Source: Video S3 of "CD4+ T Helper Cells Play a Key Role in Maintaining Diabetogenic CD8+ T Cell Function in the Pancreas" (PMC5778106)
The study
The authors use intravital two-photon microscopy of the surgically exposed pancreas in anaesthetised mice to follow two kinds of T cell during the onset of autoimmune diabetes. InsHA-mCherry mice make influenza hemagglutinin (HA) and mCherry in their beta cells. They are sublethally irradiated, then given HA-specific clone 4 CD8+ T cells and HNT CD4+ T cells in equal numbers.

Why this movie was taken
It is part of the basic description of the T cells in the pancreas, 8 days after transfer, before the mice are diabetic. After a title card, two recordings from different areas of a single pancreas are shown one after the other, lasting 15.5 and 14.5 min of real time. Green: GFP, clone 4 CD8+ T cells. Blue: CFP, HNT CD4+ T cells. Red: mCherry, beta cells. Islets are circled; tissue outside the circle is exocrine. Each image is 600 × 600 µm, a 177 µm z-projection, played at 7 frames/s. Stacks in the study were taken every 30 s to 1 min.

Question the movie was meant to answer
How many T cells of each type are present in each area, where are they relative to the islet, and how do they move?

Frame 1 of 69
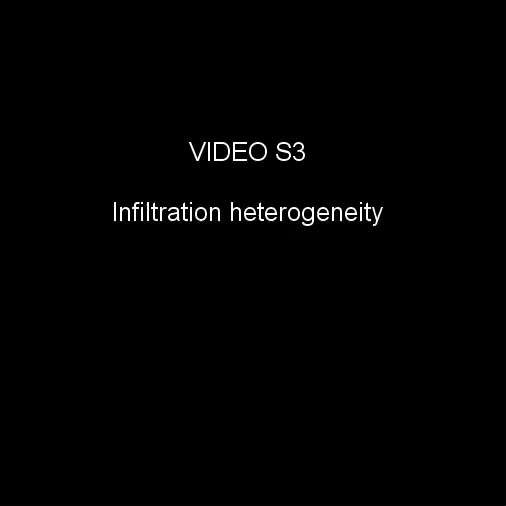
The system is a mouse pancreas in the last days before autoimmune diabetes. Its beta cells, clustered in islets within enzyme-secreting exocrine tissue, normally release insulin into a dense capillary bed. Here they also make HA, the antigen for the transferred T cells, and mCherry, which marks them. Clone 4 CD8+ cells (GFP) recognise HA peptide on MHC class I, so they can engage and kill beta cells directly. HNT CD4+ cells (CFP) need MHC class II, which beta cells normally lack, so they probably meet HA mainly on macrophages and dendritic cells that have taken up beta-cell material. In related models, such T cells are first primed in the pancreatic lymph node, then enter through activated vessels; sublethal irradiation makes space for their expansion.

At day 8 the mice are not yet diabetic, so enough beta-cell function should remain to control glucose. Two areas of one pancreas share the same circulating T cells, so differences between them would point to local control of entry, retention or expansion, or to islets at different stages of attack.

This frame is only a title card, "Infiltration heterogeneity". It announces that comparison, but shows no tissue, so T-cell number, position and movement cannot be judged yet.

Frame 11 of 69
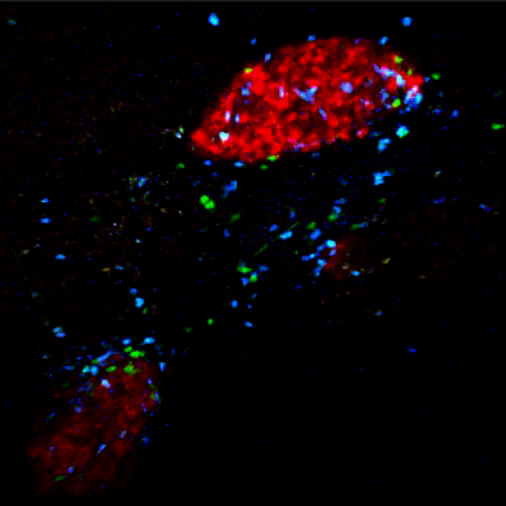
T cells have reached this first area, but the attack is still patchy and leaves much of the beta-cell mass standing. The largest islet, roughly 270 µm long, keeps dense mCherry. Scattered T cells overlie it and more crowd one end, though some may lie above or below it in this projection. A second, dimmer islet has its T cells gathered mainly at the pole facing the first, and a small mCherry patch between them has a cluster along one side. Such lopsided gathering probably marks local entry, perhaps from a venule, or antigen-presenting cells that hold T cells there.

HNT CD4+ cells clearly outnumber clone 4 CD8+ cells despite equal transfer, suggesting that CD4+ cells expanded, entered or stayed more. Both types also occupy the exocrine tissue between the islets, so infiltration is not confined to beta cells. The weaker mCherry could reflect beta-cell loss, but greater depth would also dim it. One tissue image cannot yet show movement.

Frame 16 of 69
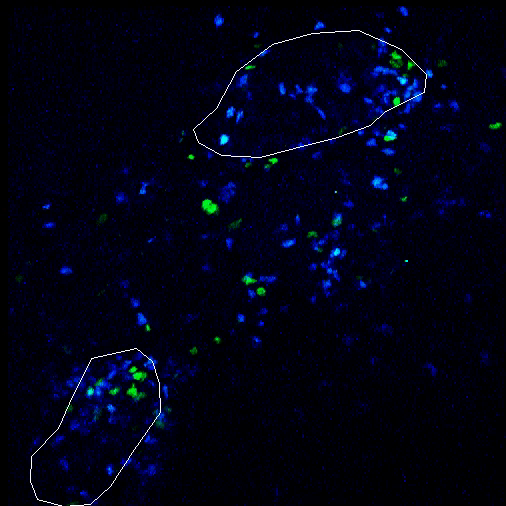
Most T cells hold their neighbourhoods, so the lopsided infiltrate is a stable arrangement at this scale rather than a wave sweeping across the islets. In the large islet, HNT CD4+ cells still crowd one end, where nearly all of that islet's few clone 4 CD8+ cells also sit, and a thinner scatter of CD4+ cells occupies the rest. A tight CD8+ pair also stays put in the exocrine tissue. Local antigen or adhesion probably retains such cells, but two views cannot separate arrest from slow wandering.

Cells in and around the smaller islet are displaced together by nearly 30 µm and the tissue between the islets by about 12 µm, while the large islet stays in place. Shared, graded displacement means the tissue has deformed between the opening image and the recording, not that T cells have migrated. Just outside the large islet's crowded end, a CD8+ cell now lies beside a CD4+ cell; they may be touching or only overlapping in depth.

The mCherry channel has been removed, so its disappearance is not beta-cell death. The small mCherry patch is uncircled, so the cluster beside it, which I linked to beta cells, falls in the exocrine category here.

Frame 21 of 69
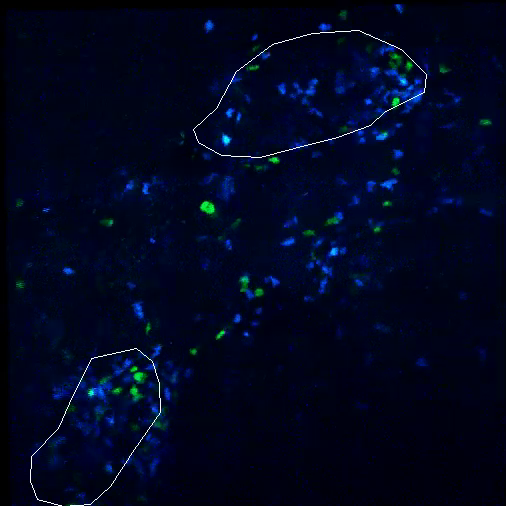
The T cells now separate into arrested and crawling ones, and the clearest crawling is in the exocrine tissue. Inside the large islet, a clone 4 CD8+ cell near the crowded end and a bright HNT CD4+ cell at the opposite tip barely shift, as does the bright CD8+ pair between the islets. Arrest fits antigen recognition, which raises calcium and strengthens integrin adhesion, but neither is measured here.

In the exocrine tissue nearly 100 µm from the large islet, by contrast, a CD8+ cell travels about 20 µm while nearby cells hold position, so this is migration and not drift. If stacks are 30 s apart, that is about 8 µm/min, a plausible crawling speed. Some 75 µm from the islet, a compact CD4+ signal resolves into two cells that move apart. The CD8+ signal beside a CD4+ cell at the islet edge fades within about three stacks, so any contact was brief, or the CD8+ cell changed depth. Individual cells therefore wander while the lopsided infiltrate persists.

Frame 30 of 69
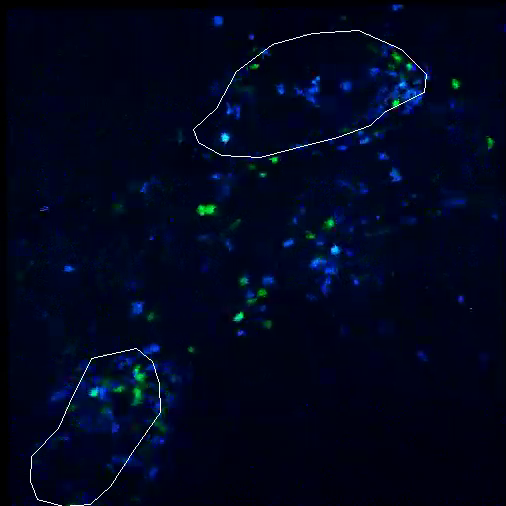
Over these nine stacks, about 4.5 min at 30 s each, T cells in the exocrine tissue crawl and pause, while many inside the islets stay arrested. A clone 4 CD8+ cell between the islets travels about 30 µm to a small mixed group, stops where its GFP overlaps the CFP of an HNT CD4+ cell within the first six intervals, and stays. The CD8+ cell already crawling far from the large islet speeds up: it covers about 50 µm in 3.5 min, near 15 µm/min, and ends against another CD8+ cell in the cluster beside the uncircled beta-cell patch. Presented antigen, chemokine or shared matrix tracks could gather such cells; chance meetings remain possible.

An HNT CD4+ cell crawls about 20 µm roughly parallel to the large islet's border, some 40 µm outside it. One of the two CD4+ cells that had moved apart now slides up against a dim, nearly stationary CD8+ cell and overlaps it. Inside, the CD8+ cell near the crowded end and the CD4+ cell at the opposite tip have barely moved, supporting sustained retention, probably by antigen. The stationary bright CD8+ pair is now more clearly two-lobed: the cells may be separating or shifting; division is not established.

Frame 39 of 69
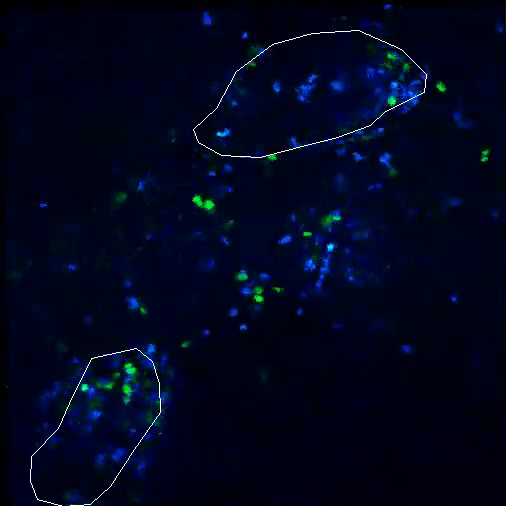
Most T cells in the islets stay arrested while T cells around them keep moving, so this looks like a retained infiltrate with ongoing local exchange. After allowing for a small shared tissue shift, the clone 4 CD8+ cell in the large islet's crowded end and the CD8+ group at the smaller islet's near pole hold position, consistent with antigen or adhesive retention.

In the mixed exocrine group, the CD8+ cell that had stopped on an HNT CD4+ cell leaves it after roughly 3 min, crawls about 35 µm in some 2.5 min and halts against other CD8+ cells; the CD4+ cell stays behind. Another CD8+ signal emerges and moves out, so such groups can persist while members change. Nearer the large islet, one CD4+ cell crawls about 25 µm roughly parallel to its border, 30–40 µm outside (5–6 µm/min at 30 s per stack). A second CD4+ cell moves about 20 µm toward the islet, leaving behind the nearly stationary CD8+ cell it had overlapped. Neither enters.

Inside the large islet, a CD4+ patch near its tapered tip dims and largely disappears, probably by moving in depth or dispersing. The bright CD8+ pair rotates and its centres move from about 9 to 15 µm apart, so these cells are loosely held; division remains unproven.

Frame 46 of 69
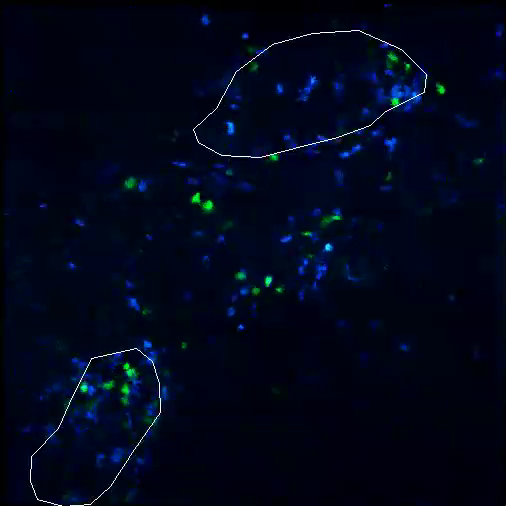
Clone 4 CD8+ cells are still moving between neighbours outside the islets, and two of them end beside HNT CD4+ cells. In the mixed exocrine group, one CD8+ cell leaves its CD8+ neighbour after the first stacks, stretches as it crawls about 20–25 µm through the group, and finishes where its GFP overlaps CFP. A second, nearer the paired CD8+ cells, travels roughly 20 µm to a nearly stationary CD4+ cell and stays beside it. Both may be sampling antigen on a shared presenting cell, but that is a guess, and depth overlap could mimic contact. The bright CD8+ pair now stands as two distinct cells about 17 µm apart, so its long contact has ended.

Arrested cells in the large islet are not inert: the CD4+ cell at its tapered tip swings its long axis by about 90° while shifting only around 10 µm, as a tethered, living cell would. The CD8+ cell at the crowded end and the smaller islet's CD8+ group hold position. The CD4+ cell crawling outside the border has slowed and stretched along it, while the other continues about 20 µm toward the islet; both are still outside.

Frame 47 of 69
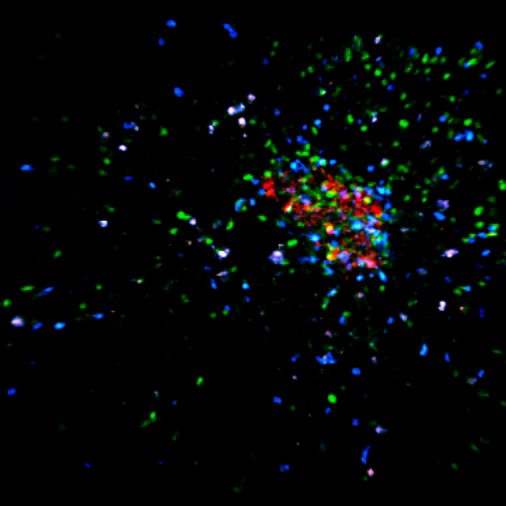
The movie has cut to the second area, where T cells have penetrated the islet far more heavily, so the change is a difference in place, not in time. Clone 4 CD8+ and HNT CD4+ cells lie throughout and around an islet whose mCherry spans about 170 by 95 µm, with CD4+ cells massed along one flank. The mCherry is broken into patches with T cells between them. That fits beta-cell killing, but T cells overlying the islet or uneven depth could also break it up, and this islet's earlier state is unknown.

CD8+ and CD4+ cells are now about equally numerous, roughly 150–200 of each, with many CD8+ cells spread through the exocrine tissue on one side. The CD4+ excess in the first area was therefore local, which weakens my suggestion of greater overall CD4+ expansion and favours local entry, retention or division. Inflamed vessels and chemokines may recruit both types here. Cells bright in all channels are probably autofluorescent, perhaps macrophages, so I would not count them as T cells.

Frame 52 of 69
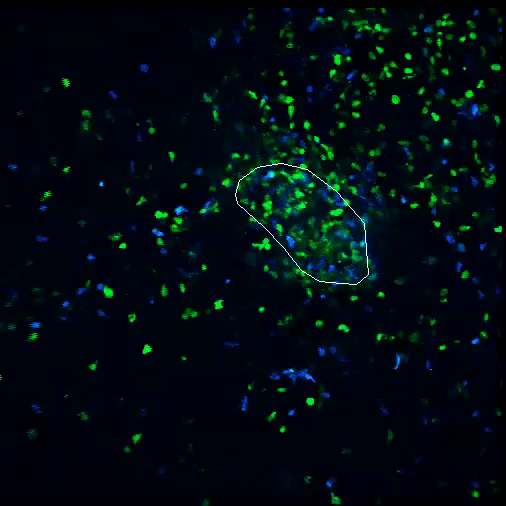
Clone 4 CD8+ cells are the most conspicuous T cells in this recording, both through the islet and in the exocrine tissue around it, unlike in the CD4+-rich first area. They appear about twice as numerous as HNT CD4+ cells, but CFP is dimmer than in the opening image, where the two were near parity, so CD4+ cells are probably undercounted. In the outlined islet, roughly 190 by 100 µm, CD8+ cells fill most of the interior, with CD4+ cells interspersed. Beyond it, many separate CD8+ cells crowd the exocrine tissue on one side and thin out on the other. Exocrine cells should not make HA, so local chemokines, inflamed vessels or antigen-carrying phagocytes probably sustain this spread.

The mCherry channel is again omitted, so its loss says nothing about beta cells. The CD4+ band along one flank is less distinct in the dim CFP, so I cannot yet say whether it is stable. The tissue is also offset by 25–30 µm from the opening image and matches it only loosely, so this first stack does not show crawling or arrest.

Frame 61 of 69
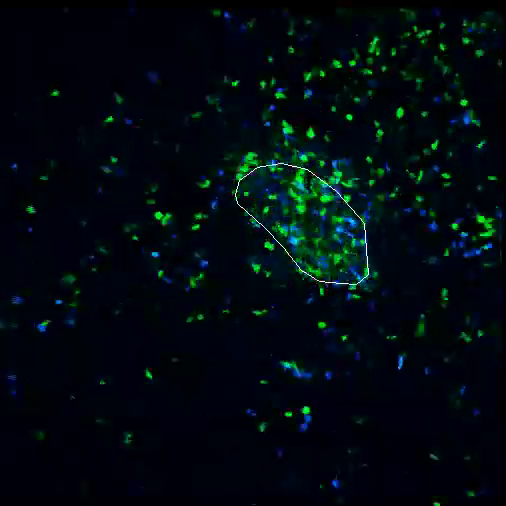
The two T-cell types behave differently in this islet: clone 4 CD8+ cells reshuffle while many HNT CD4+ cells are arrested. Several CD4+ cells along one flank, the opposite flank and one pole keep the same places over these stacks, while the CD8+ pattern around them has largely changed within about five stacks, roughly 4 min if the 18 stacks span the stated 14.5 min. CD4+ arrest fits repeated recognition of HA on MHC class II, probably on islet phagocytes; CD8+ cells may be searching among beta cells, though crowding prevents following individuals.

The other pole loses about 30% of its GFP signal, and CFP there falls too, while CD8+ cells collect just outside its border. Because CD4+ cells elsewhere in the islet stay fixed, the whole islet has not moved; cells leaving or local tissue deformation remain possible.

In the exocrine tissue, one rounded CD8+ cell shifts about 15 µm while others within 60 µm move less than 10 µm. Farther out, CD8+ and CD4+ cells become a denser mixed group beside a fixed landmark, perhaps on chemokine or antigen-carrying cells, or by entry from the edge or another depth. On the islet's far side a loose CD4+ cluster breaks up; one of its cells meets a rounded CD8+ cell, and a CD8+ cell comes to abut a long CD4+ cell. Contact is unproven.

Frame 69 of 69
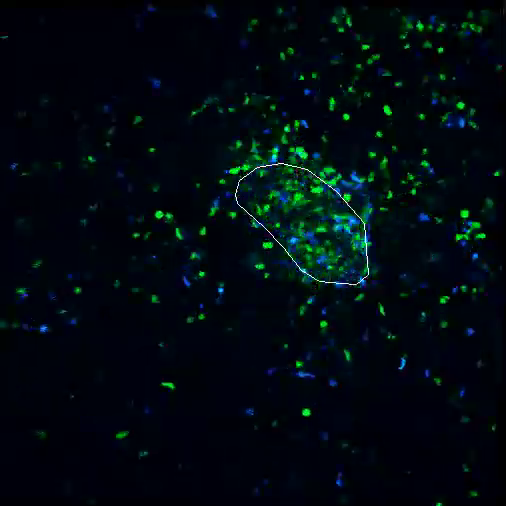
HNT CD4+ arrest and clone 4 CD8+ reshuffling continue in this islet. Several CD4+ cells still sit at the places they held before, mainly along the flanks and at one pole, while the CD8+ pattern keeps changing. The depleted pole does not refill: its CD8+ and CD4+ signal stays low and CD8+ signal just outside it rises further, so the loss lasts to the end of the movie. Net exit or local tissue deformation could explain it; fixed cells elsewhere argue against a shift of the whole islet.

In the exocrine tissue, one CD8+ cell holds its place while its CD8+ neighbour moves about 15 µm. Farther from the islet, another CD8+ cell rests, then stretches and crawls; it covers about 27 µm over these eight stacks (about 4 µm/min if stacks are some 50 s apart). The two mixed pairings on the islet's far side come apart. In one, the CD4+ cell leaves and the rounded CD8+ cell stays still; in the other, the CD8+ cell moves off while the long CD4+ cell stays. Either partner can therefore be the arrested one. Shared antigen presentation, if present, held each pair for only several minutes, though changes in depth could also separate them. The denser far group keeps its CD8+ cells as CD4+ signal thins.

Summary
Beta cells here make HA, so clone 4 CD8+ cells can recognise them directly, while HNT CD4+ cells probably need HA presented on MHC class II by phagocytes.

In the first area (frames 11–46, 15.5 min by the background, 30 s per stack), CD4+ cells outnumber CD8+ cells. Most of the few CD8+ cells inside the islets sit at one end of each; CD4+ cells favour the same end but are also scattered. This arrangement lasts throughout. Several islet cells of both types stay arrested or pivot in place, probably held by antigen or adhesion. Outside, cells crawl, pause and exchange neighbours, with individual tracks of about 5–15 µm/min.

In the second area (frames 47–69, 14.5 min, about 50 s per stack if its 18 stacks span that time), both types fill and surround the islet and CD8+ cells are far more abundant. Many islet CD4+ cells keep their places, while the islet's CD8+ pattern largely changes within a few minutes. One islet pole loses T-cell signal and does not regain it. In the exocrine tissue some cells hold position while others crawl, and mixed pairs separate within minutes.

The areas show different local states, not a time course. Killing and beta-cell loss were not followed, because mCherry is omitted from the recordings.

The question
The movie answers partly. By spot counts, the first area holds about 25–50 CD8+ cells and roughly three to four times as many CD4+ cells, concentrated at islet ends and spread through the exocrine tissue between islets (frames 11, 21, 39). The second holds around 150–250 CD8+ cells, throughout the islet and around it. CD4+ cells are about equally numerous in its opening image (frame 47) and about half as numerous in the recording (frames 52, 69), where CFP is dimmer. The difference in abundance and composition is clear; exact counts are not, because cells overlap in projection. Arrest and crawling coexist in both areas (frames 21–46, 52–69). Arrest holds both types in the first islets but mainly CD4+ cells in the second. Crowding prevents tracking of individual CD8+ cells there, so average speeds cannot be compared. Other work in this model found slower T cells in islets than in exocrine tissue, with confined CD8+ motion (PMC5990596).

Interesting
1. The CD4+ to CD8+ ratio differs strongly between areas of one pancreas, from about 3–4 to 1 down to parity or below. Local entry, retention or division could cause this, or different stages of attack. I am confident of the lower ratio, less sure that CD8+ cells truly outnumber CD4+ cells, and unsure of the cause. Short-term transfer of labelled cells, dye dilution and counts across many islets would separate these.

2. In the heavily infiltrated islet, CD4+ cells hold position while the CD8+ pattern turns over. Stable antigen presentation to CD4+ cells, with CD8+ cells searching or moving between targets, could explain it. I am fairly sure of the difference, though crowding could exaggerate CD8+ change, and unsure of the reason. Blocking MHC class II, with three-dimensional tracking and a calcium reporter, would test it.

3. In the first area, the infiltrate stays concentrated at one end of each islet, most strongly for CD8+ cells, while cells outside move. This could mark a vessel entry site or clustered antigen-presenting cells. I am fairly sure of the pattern and unsure of the reason. Imaging labelled vessels and CD11c+ cells, then blocking integrins, would test it.

4. Mixed CD4+ and CD8+ groups in exocrine tissue gain and lose members within minutes. They could be brief sampling of HA on shared phagocytes, or chance crowding. I am moderately sure of the exchange but unsure of contact. Labelled phagocytes, alongside T cells that ignore HA, would help.

